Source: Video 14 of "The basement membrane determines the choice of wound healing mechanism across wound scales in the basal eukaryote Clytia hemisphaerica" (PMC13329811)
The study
The authors make wounds of different types and sizes, from holes in single cells to large tissue gaps, in the single layer of epithelial cells covering the bell of the live Clytia medusa. They film the healing and ask what determines which closure mechanisms cells use.

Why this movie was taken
It is the live example of a large wound. Large wounds were made by gentle suction on the epithelial sheet with a Pasteur pipette, which tears the sheet so that its edges pull apart; the gap exposes the basement membrane under the cells. No inhibitor is mentioned. This is a single-panel, label-free DIC (transmitted light) time-lapse, so there are no fluorescent markers. Images were taken every 11 s and play at 7 frames per second; no clock or scale bar is printed. Epithelial cells are about 50 µm across. Frames were aligned computationally after recording, so black borders can appear and are not tissue.

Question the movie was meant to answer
How do the cells at the wound edge, and those in the rows behind it, behave over time next to a large gap?

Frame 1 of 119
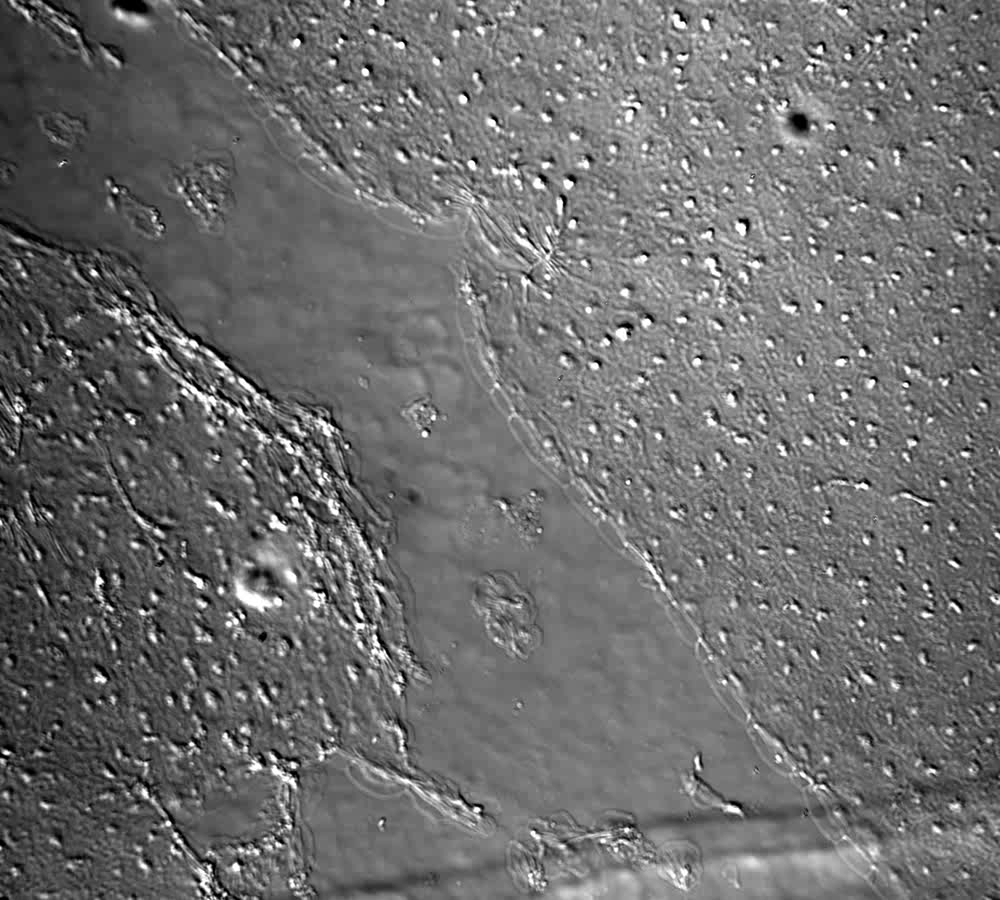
The exumbrellar epithelium of the Clytia medusa is a single sheet of broad, flat, transparent cells on a basement membrane, with the largely acellular, gelatinous mesoglea beneath. Normally each cell is held on all sides by its neighbours and the sheet stays still as a barrier. Tearing it removes those contacts and exposes matrix that cells can crawl on. Earlier work in Clytia found that marginal cells spread lamellipodia over this matrix, that cells behind can join in collective migration, and that contractile actin cables can also draw edges in. The movie tests how marginal cells and the rows behind share the work when the gap is many cells wide.

At this point the wound is wide open, but its cells are already responding. Along the smoother margin, thin scalloped lamellae reach onto the smooth, bare basement membrane. Behind them, the evenly spaced refractile spots, probably nuclei or perinuclear material, suggest an orderly sheet. The opposite margin is ridged and crowded, as if the sheet recoiled or folded when torn, yet it too has thin fringes in places. Isolated clumps on the matrix are probably cells or fragments left by the tear. One frame cannot show whether the rows behind are moving.

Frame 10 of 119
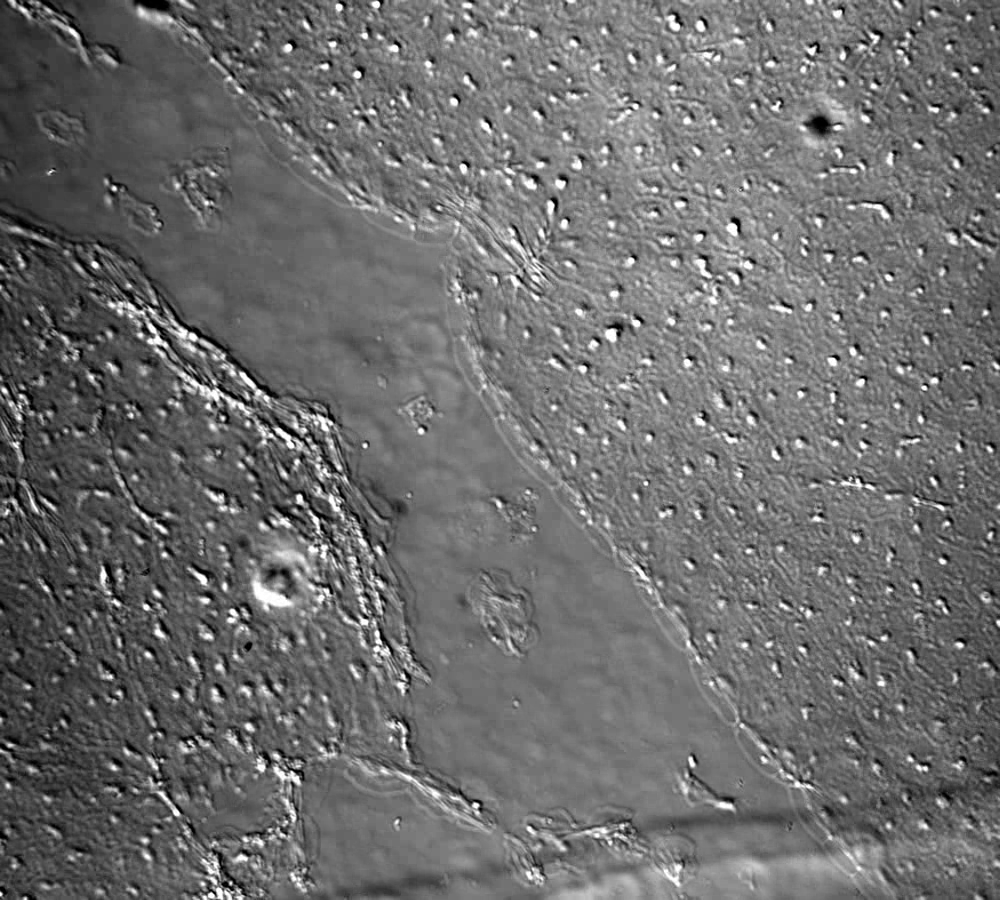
The sheet along the smoother margin has begun to crawl into the gap, and the cells behind are coming with it. Over about 100 s its lamellae gain roughly a quarter of a cell width (about 10-12 µm) on the stranded clumps, so closure is already near 7 µm per minute. Refractile spots in the first two rows shift the same way almost as far, and spots six rows back by more than half as much. Marginal cells are therefore not simply stretching away from stationary followers. Intact junctions could pass their pull rearward, but the following cells may also crawl, using basal lamellipodia not resolved here.

The radiating folds at the notch travel with the sheet and do not flatten. The ridged margin opposite gains less, at most about half as much, yet spots behind it also shift toward the gap by more than a tenth of a cell width, near and far rows alike. Both sides contribute from the start, unequally.

At the end of the gap near the branched clump, a tongue of the ridged margin and a stranded island extend lamellae toward each other until little bare matrix separates their tips.

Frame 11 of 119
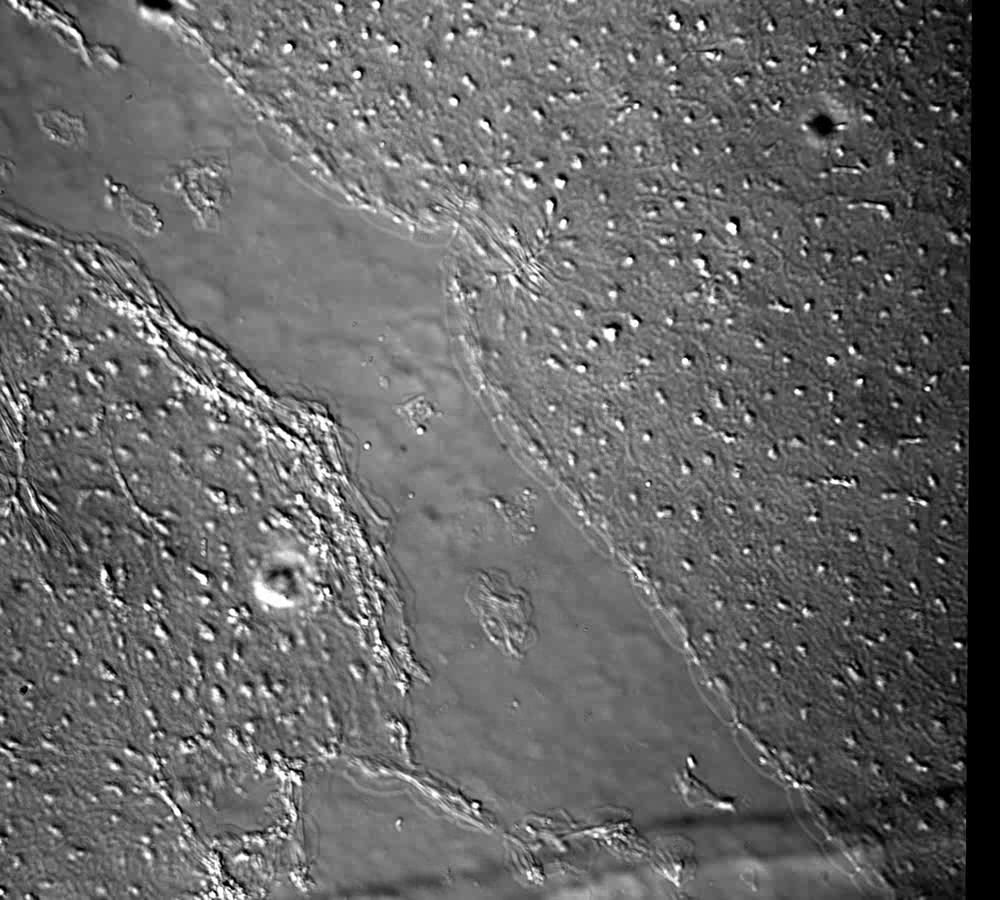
The sheet barely changes in these 11 s, which fits slow crawling rather than an abrupt snap of released tension. Along the smoother margin the lamellae still fringe the bare matrix. Any gain against the stranded clumps is too small to separate from frame-alignment error, and the newly exposed border is an alignment effect, not tissue pulling away.

Several rows behind the margin, the refractile spots keep almost the same spacing and neighbours. The cells there show no clear exchange of places or sudden stretching, so the sheet probably remains mechanically continuous. That continuity would let an advancing edge pull on its followers, but it does not tell us whether those followers also crawl. The folded tissue at the notch and the crowded opposite margin also hold their form, with no detectable unfolding or contraction on this timescale.

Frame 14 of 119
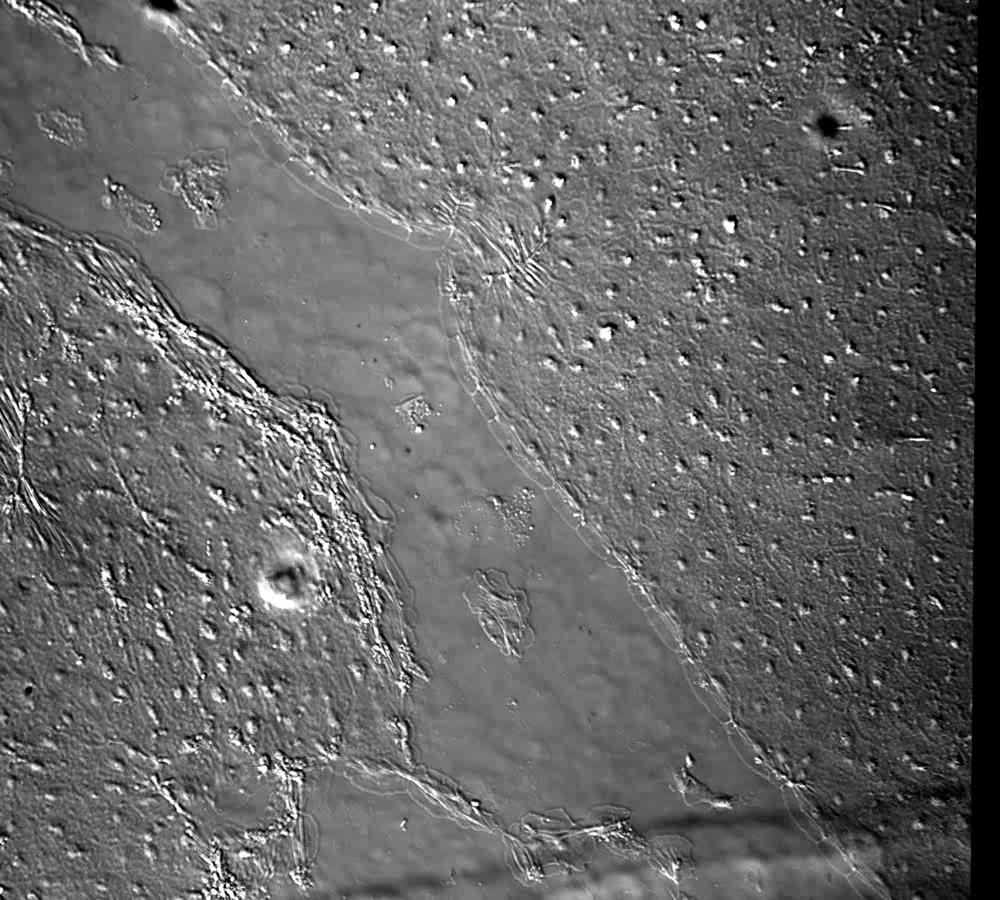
The marginal cells along the smoother edge keep crawling, and the sheet behind them still follows. Over 33 s this edge gains about a tenth of a cell width on the stranded clumps, which hold their spacing, and refractile spots in the nearest rows shift toward the gap by nearly as much. Farther back the sheet is uneven. From the notch toward the branched clump, spots many rows deep keep most of that pace, while on the other side of the notch movement fades within a few rows. A sheet drawn from its front would behave this way, as would crawling recruited to different depths; the shifts are close to alignment error.

Sharper focus now resolves cell borders crossing the marginal fringe, showing that neighbouring cells each hold a section of lamella while remaining side by side. Many cells therefore probably share the traction, with no single leader pulling ahead. Scalloped skirts around some stranded clumps suggest living cells that also spread on the matrix; in earlier Clytia work such islands spread and zippered together but did not migrate (PMC5735930).

The tongue of the ridged margin now meets the nearby island, and a fine strand runs across the contact. The notch folds persist, and the ridged margin's own gain is too small to resolve.

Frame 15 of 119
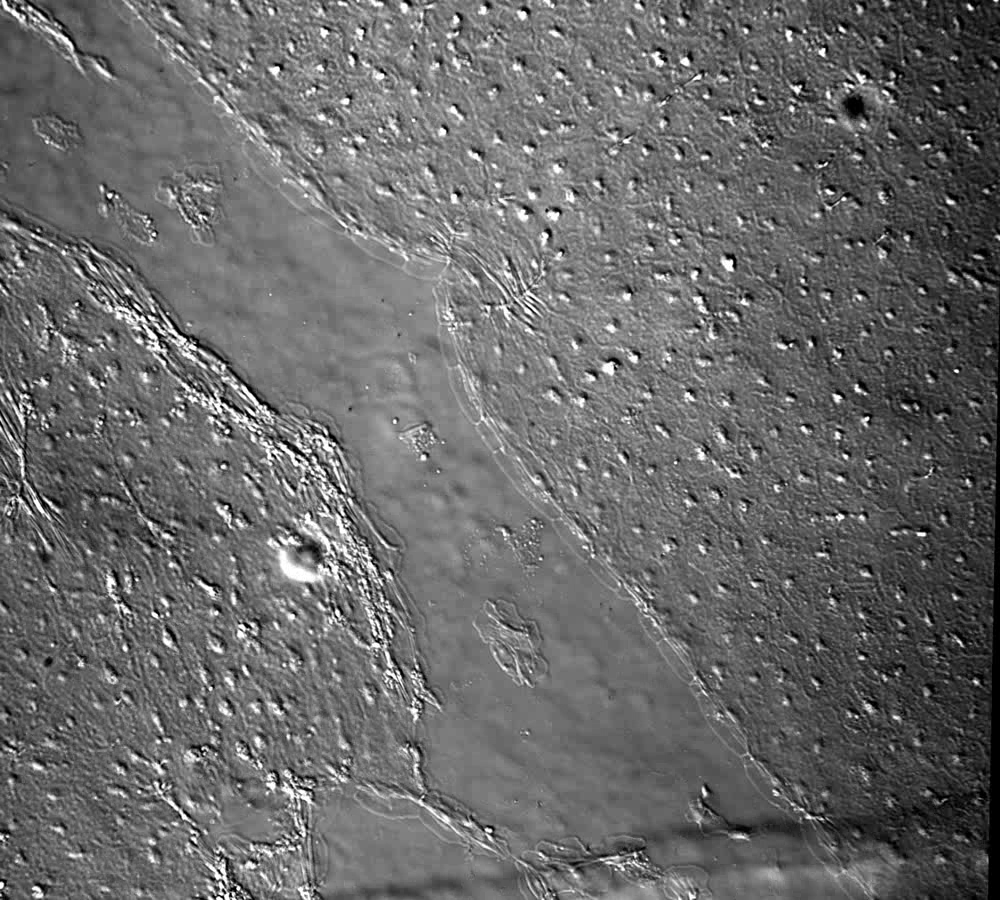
The bell itself probably flexed during these 11 s, carrying the epithelium with it. Besides a shared displacement, the stranded clumps draw apart from one another along the length of the gap, by roughly 4-5%. Refractile spots deep in the intact sheet beside the smoother margin spread along the gap and close up across it, each by nearly 3%. Simple drift or crawling would not strain bare matrix and far-off cells together, so the mesoglea is probably deforming. These exumbrellar cells are not contractile themselves (PMC5735930), so the likely driver is muscle elsewhere in the bell, or a movement of the mounted animal.

The sheet seems to ride this strain elastically: its cells keep their neighbours, while several short creases far behind the margin shorten and tilt, as buckles do when the direction of stress changes. The opposing margins come slightly closer, but this change is small enough to be largely passive. The marginal cells keep their lamellae, with no clear surge of spreading.

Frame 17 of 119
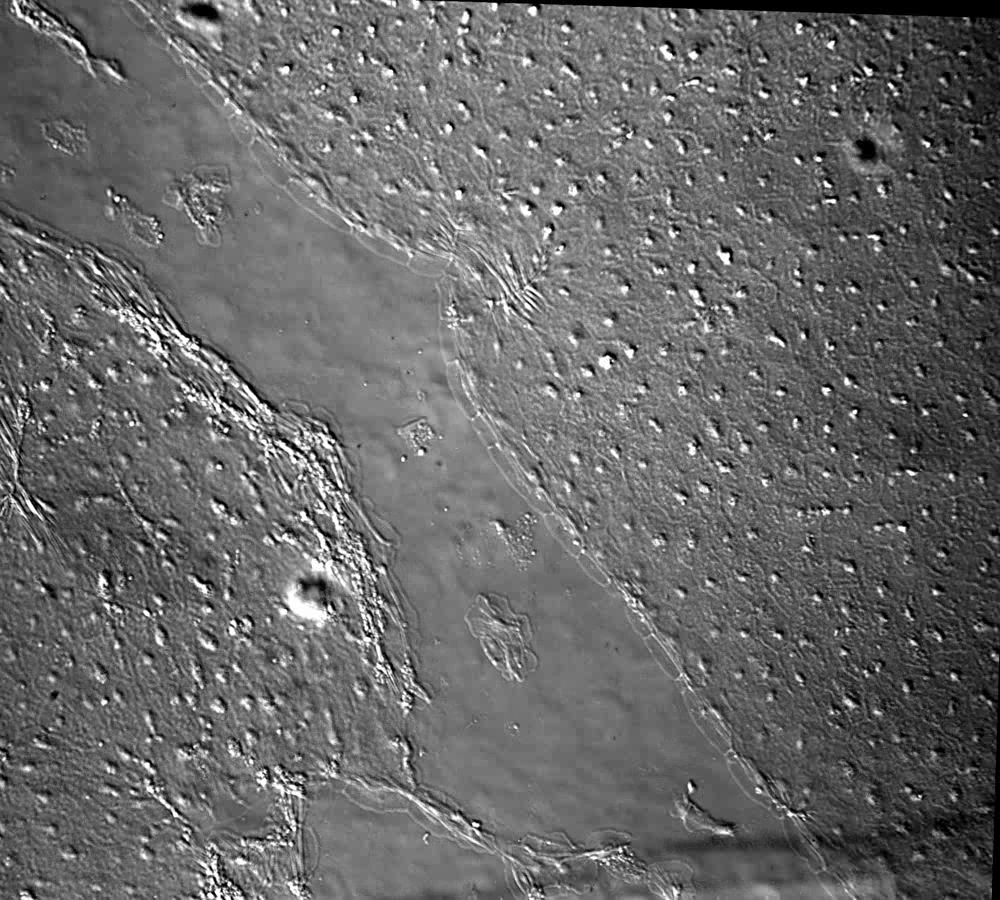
The bell is partly recovering the strain it took on a moment ago, with the epithelium carried along. The stranded clumps draw back toward one another along the gap by about 2-3%, mostly in the last 11 s, and refractile spots deep in the sheet shift unevenly too. Partial reversal within tens of seconds fits an elastic mesoglea recoiling after a muscle contraction or a movement of the mounted animal; it would not be expected of crawling.

Through this the epithelium keeps its neighbours, and the marginal cells keep their lamellae. The smoother margin draws slightly nearer some clumps, perhaps by a tenth of a cell width, but a gain that small could be passive strain as much as traction. The folds at the notch persist, and the piled-up cells opposite stay bunched despite their thin fringe, so one flex has not unfolded them.

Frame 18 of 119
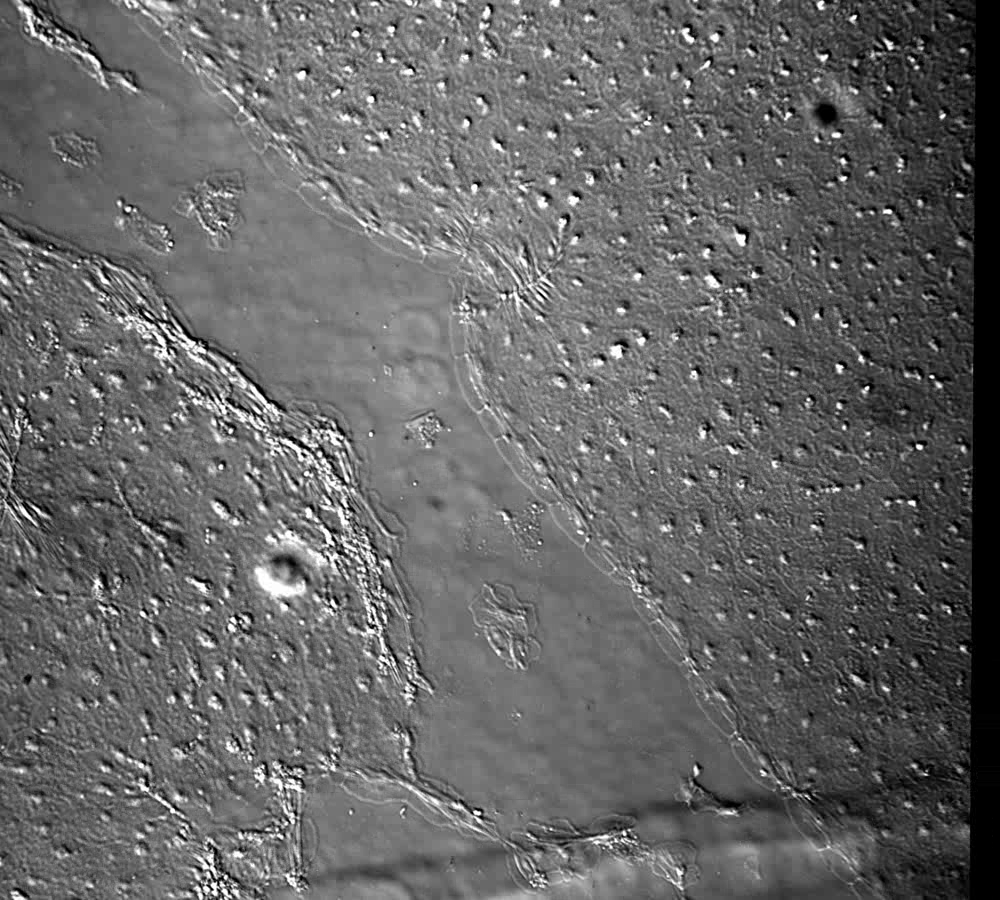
The bell springs back past its resting shape, and the wound passively changes shape with it. The stranded clumps draw together along the gap by more than 3% in 11 s. Most of the flex had already been recovered, so they end about 2.5% closer together than before it began. Across the gap the smoother and ridged margins move slightly apart. Such an overshoot fits an elastic mesoglea rebounding, or the muscle acting in the opposite sense. The small narrowing noted during the flex was therefore partly passive strain of the mesoglea, not closure.

Refractile spots deep in the sheets on both sides shorten along the gap by about 2.5-3% and spread across it by about 4%, yet keep their neighbours, so the epithelium deforms as one continuous layer with its substrate. At the notch, extra short ridges stand out across the folds, and a deep crease lengthens slightly; the sheet probably buckles again under compression along the gap. The marginal lamellae stay in place. Any crawling gain over these 11 s is hidden by this strain.

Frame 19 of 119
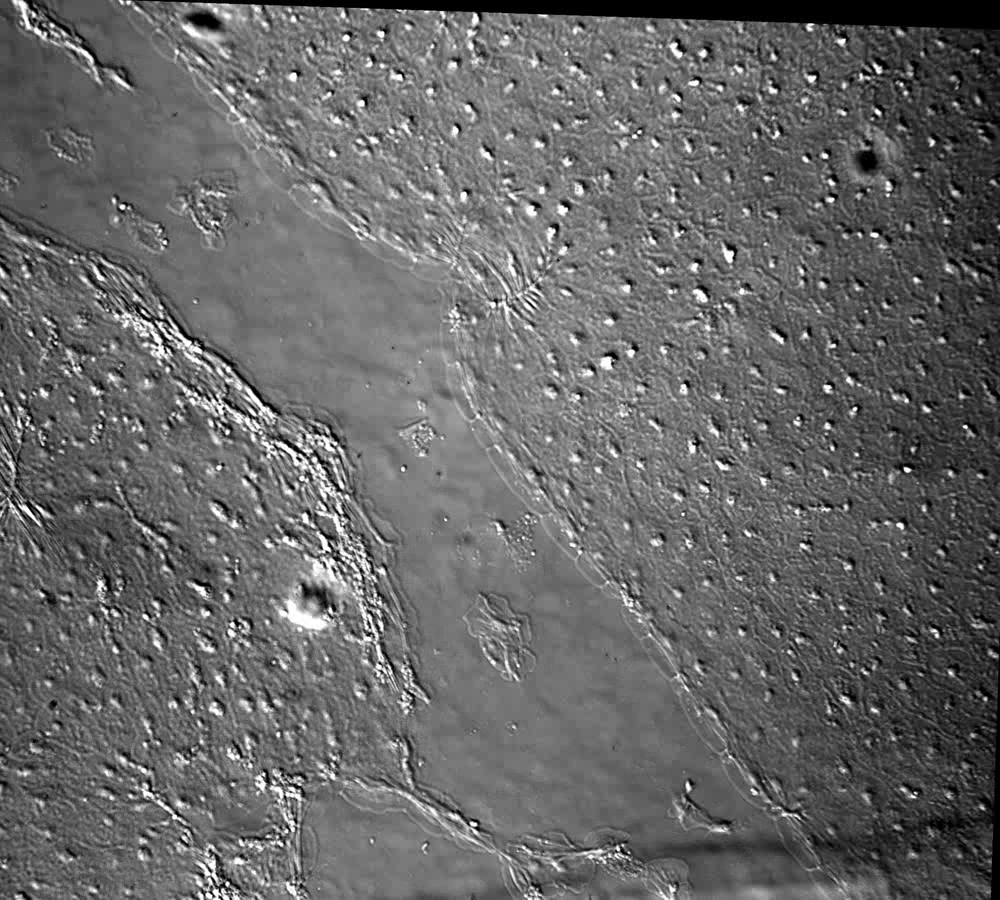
The bell settles back to its resting shape. After being squeezed together past rest, the stranded clumps separate along the gap by about 2%, which returns their spacing to within half a percent of its value before the flex. Refractile spots deep in the sheets on both sides spread by a similar amount in that direction while closing up by slightly more across it. One flex, a rebound beyond rest and a return fit a single episode in an elastic mesoglea, whether driven by muscle or by a shift of the mounted animal. The large dark spots shift with the frame edge, so they are optical marks, not migrating cells.

The epithelium again deforms without tearing: cells many rows back keep their neighbours, and the notch folds and the piled-up opposite margin persist. Marginal cells keep their lamellae on the matrix, so adhesion survives the strain. Compared with the state just before the flex, the smoother margin is nearer the clumps by roughly a tenth to a fifth of a cell width where it can be followed, so crawling probably continued through the episode.

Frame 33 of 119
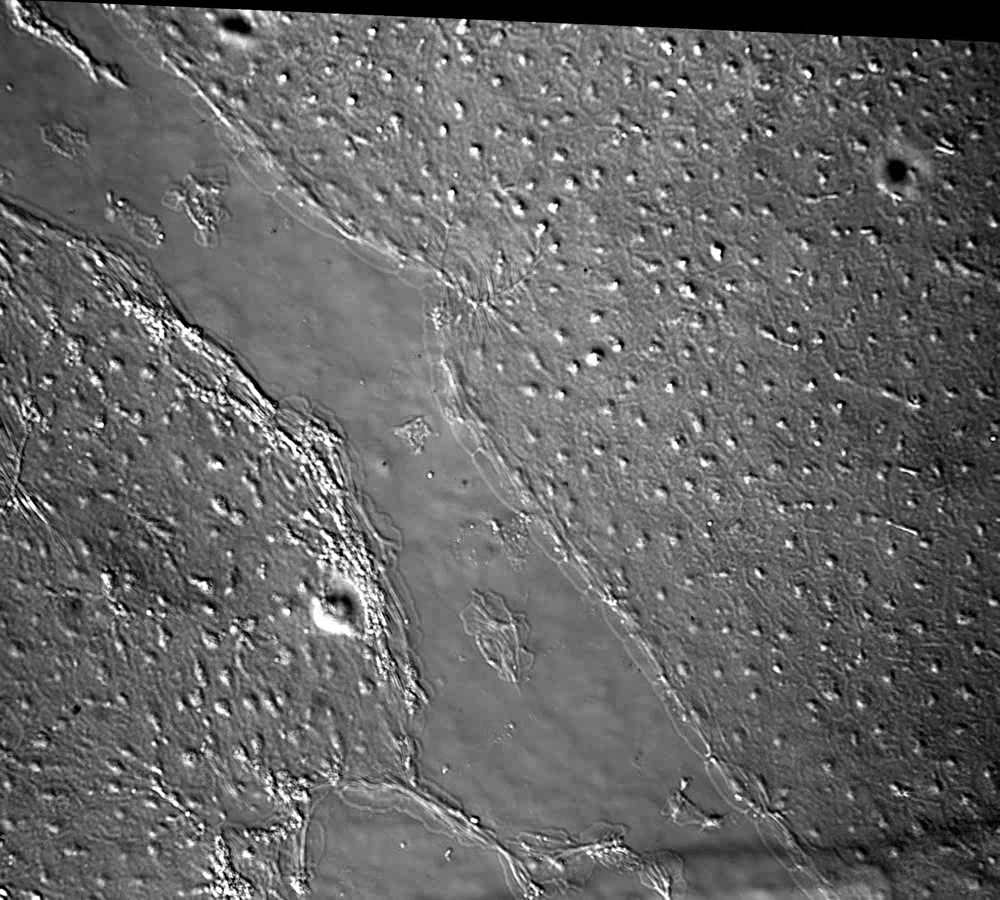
Both margins now advance over the matrix, and this gain is convincing as active closure because the stranded clumps have kept almost the same spacing over about 150 s, leaving little net bell strain to mimic it. Along the smoother margin, marginal cells gain roughly a quarter to nearly half a cell width on the clumps, and their lamellae all but reach one granular clump. Several rows back, refractile spots also move toward the gap, but by less, so the sheet follows while stretching slightly. This fits traction passed through junctions, though hidden crawling by followers remains possible.

The sheet is also taking up slack. At the notch, the short cross-ridges flatten, though the main folds persist; behind the ridged margin, a crease fades. That margin gains less and stays piled up, but its thin fringe is creeping forward, so it is slow rather than stalled. New short creases deep behind the smoother margin, running obliquely toward the gap, may be tension wrinkles or residual bell strain.

